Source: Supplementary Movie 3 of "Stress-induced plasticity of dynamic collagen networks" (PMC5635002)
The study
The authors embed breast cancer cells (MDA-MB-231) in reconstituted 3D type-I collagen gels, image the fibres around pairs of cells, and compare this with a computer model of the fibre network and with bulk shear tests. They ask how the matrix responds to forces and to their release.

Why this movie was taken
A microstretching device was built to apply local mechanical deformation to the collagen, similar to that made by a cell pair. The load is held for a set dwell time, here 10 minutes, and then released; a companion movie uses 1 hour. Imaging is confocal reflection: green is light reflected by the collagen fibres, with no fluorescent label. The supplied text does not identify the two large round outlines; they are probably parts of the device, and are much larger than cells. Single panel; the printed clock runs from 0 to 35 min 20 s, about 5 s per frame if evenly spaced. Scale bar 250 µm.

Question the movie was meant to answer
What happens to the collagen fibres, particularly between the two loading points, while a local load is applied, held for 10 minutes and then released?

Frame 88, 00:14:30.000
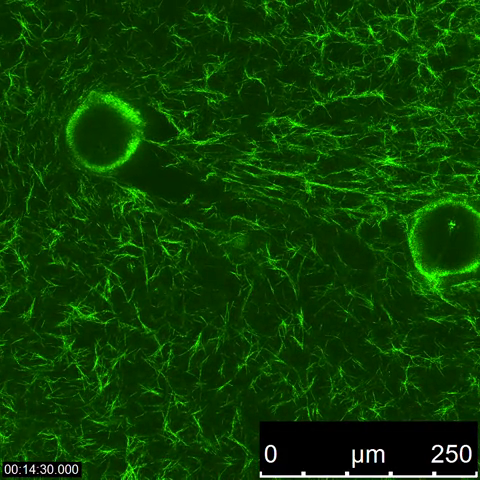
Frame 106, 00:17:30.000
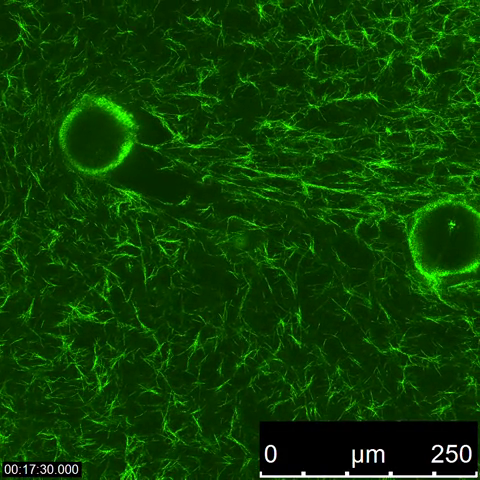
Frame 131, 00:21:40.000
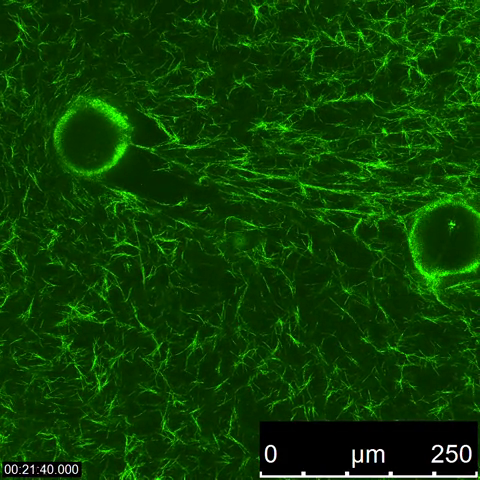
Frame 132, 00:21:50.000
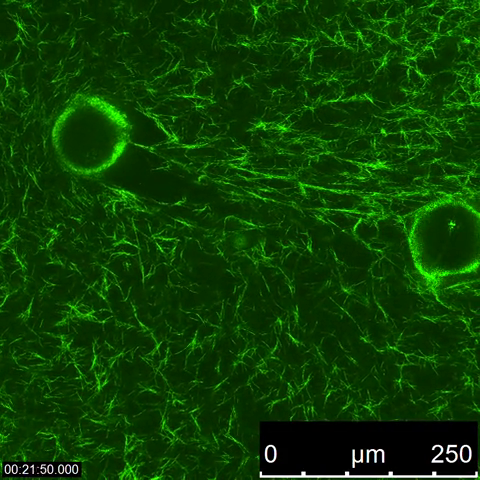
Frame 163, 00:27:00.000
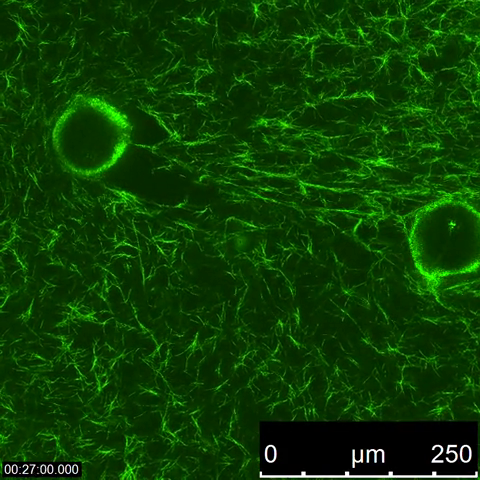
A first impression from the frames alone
At nearly the same probe separation, the network is aligned and taut during loading but wavy and less aligned during unloading. Seen: separation is roughly 400 µm at 10:00 and at 29:40, and about 407 µm at 14:30. At 10:00 the inner strand is straight and the band is clear. At 29:40 the strand is short and wavy, the cluster below the probe is curled, and only about half of the gain in fibre order remains. Simple retention of alignment predicts more order on the return, not less. Inference: the force path lengthened during the hold, through slipped contacts, fibre sliding or peeling at the probe. It would then go slack before the probe got home. Plastic change would appear here as early slack and buckling rather than as surviving alignment, so end-point alignment alone could miss it. Caveats: the probe lies further sideways at 29:40, and the imaged depth has changed.

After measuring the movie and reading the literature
Stretched collagen takes a different path back
In one of two stretch-and-return runs on the same gel, fibres beside the fixed needle were less aligned on the way back than on the way out at the same needle spacing; the other run showed the opposite over most of the return, so this is one loading loop and not evidence of slack.

The question was whether collagen is less ordered on return than on the way out at equal needle spacing, and whether that means the loaded path had lengthened and gone slack.

What counts against it comes first. The reader's frames were not equally spaced: 408, 420 and 403 µm. Matched at 403 µm, order in the band between the needles is 0.227 out and 0.220 back, so most of the visible contrast at 29:40 is a comparison of different stretches. The strand at the moving needle is no wavier on return (1.024 against 1.029 path over chord); it points differently because the needle came back 13-14 µm to one side. The half of the band next to that needle shows no loss. And the only other device movie, on the same gel after a one-hour hold, shows higher order on return in 5 of 5 matched pairs between 410 and 440 µm. The effect is therefore present in 1 of 2 runs on one gel.

What remains is real in that run. At 410-420 µm order is lower on return by about 0.05. The loss sits beside the fixed needle, in 6 of 6 matched pairs, and the imaged plane matches. Below 400 µm the curves cross and the returning gel is more ordered, partly through focus drift and a refocus at frame 200.

Tracked fibres show that at 410 µm the lengthwise stretch is similar (6.9% and 6.2%) while the sideways squeeze is less on return (18.5% and 14.7%). This speaks against a longer path. Where the gel does stay longer, below 400 µm, it is more aligned, as simple retention predicts. Local strain does not fully set order: the whole-band collapse fails within each half, and an affine warp fails in two of three informative steps.

I favour an ordinary viscoelastic and plastic loop in a network with strong lateral contraction, at about 55%. The cause is untested. The needle's sideways return is a live rival, though a similar sideways step in Movie 4 gave no fall in order. Tilt out of plane and slip at the fixed needle cannot be tested here.

The paper shows only end states of these runs (Supplementary Fig. 5). The nearest work opened, PMC2691583, already reports two-tip stretching, large lateral contraction, permanent alignment and loading/unloading asymmetry. What is left is a local loss of order beside the fixed needle in one run.

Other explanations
1. Separation mismatch in the reader's pairs. Explains most of the 29:40 contrast in the probe-centred band. Against: a gap of about 0.045-0.055 remains at 410-420 µm. Certain as a contributor, about 10% as the whole.
2. Sideways return path of the probe (11-12 px, 13-14 µm). For: measured; it changes the strand's direction. Against: in Movie 4 a sideways step of 12-13 px at nearly the same separation (446.5 to 450.5 µm) gave no fall in order in either half (left +0.033, right +0.004, both intervals include zero), and a 13-19 px offset on unloading went with higher order. Not excluded: that step was at higher stretch and no offset-matched pair exists in Movie 3. About 15%.
3. Early slack from a lengthened path or peeling at the moving probe (the reader's). For: below 400 µm the gel stays longer on return (4.7% at 386 µm vs about 2% loading), and the cluster curls. Against: order there is higher; at 410 µm the tracked band is not longer; the strand is not wavier; no loss in the half next to the moving probe; opposite sign after the 1 h hold. Slip at the fixed probe is not tested. About 10%.
4. Focus or strands tilting out of plane. In-plane matches argue against a plane shift at 403-425 µm, but local tilt beside the fixed probe cannot be excluded without z-stacks. About 10%.

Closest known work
Nearest: PMC2691583 (Vader 2009; passages opened). Same: two-tip local stretching of collagen gels, fibre order against strain, very large lateral contraction, permanent alignment in uncrosslinked gels, and a loading/unloading asymmetry acting mainly on unloading, put down to fibre stretching on loading and bending on unloading. Left as new, from one run: lower order on return at matched separation, confined to the half beside the fixed tip, with crossing at lower separation. Not found in the passages read; its figures were not viewed.
PMC8115695 (passages opened). Same: strain memory (Mullins-type) in cyclic shear of collagen, citing Munster 2013, which I did not open. Differs: bulk stress, no local fibre order.
PMC5635002 (source, opened). Same runs, end states only.
PMC6472805 (abstract only, not opened): plastic remodelling by cell forces.

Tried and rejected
Strand waviness: not confirmed.
Probe-centre error: second method, same sign at 400-425 µm, gap 0.014 at 425 µm.
Region choice: probe-centred and tracked regions agree above 405 µm but differ at 403 µm, and the half-by-half order in Movie 4 depends on how the halves are fixed.
Affine warp as full account of order: rejected.
Local shape strain as full account: fails by halves.
Loop closure f1 to f213, nearly the same plane: axial +0.6%, transverse -0.9%, order 0.06 to 0.05, so almost full recovery.
Poroelastic lag: would keep the squeeze on fast release; Movie 3 shows the reverse, Movie 4 would fit it, so it is not excluded as a part.
Not possible here: offset-matched pairs, force, z-stacks, crosslinked gels, more gels. Literature: 7 searches; a missing hit is weak evidence.

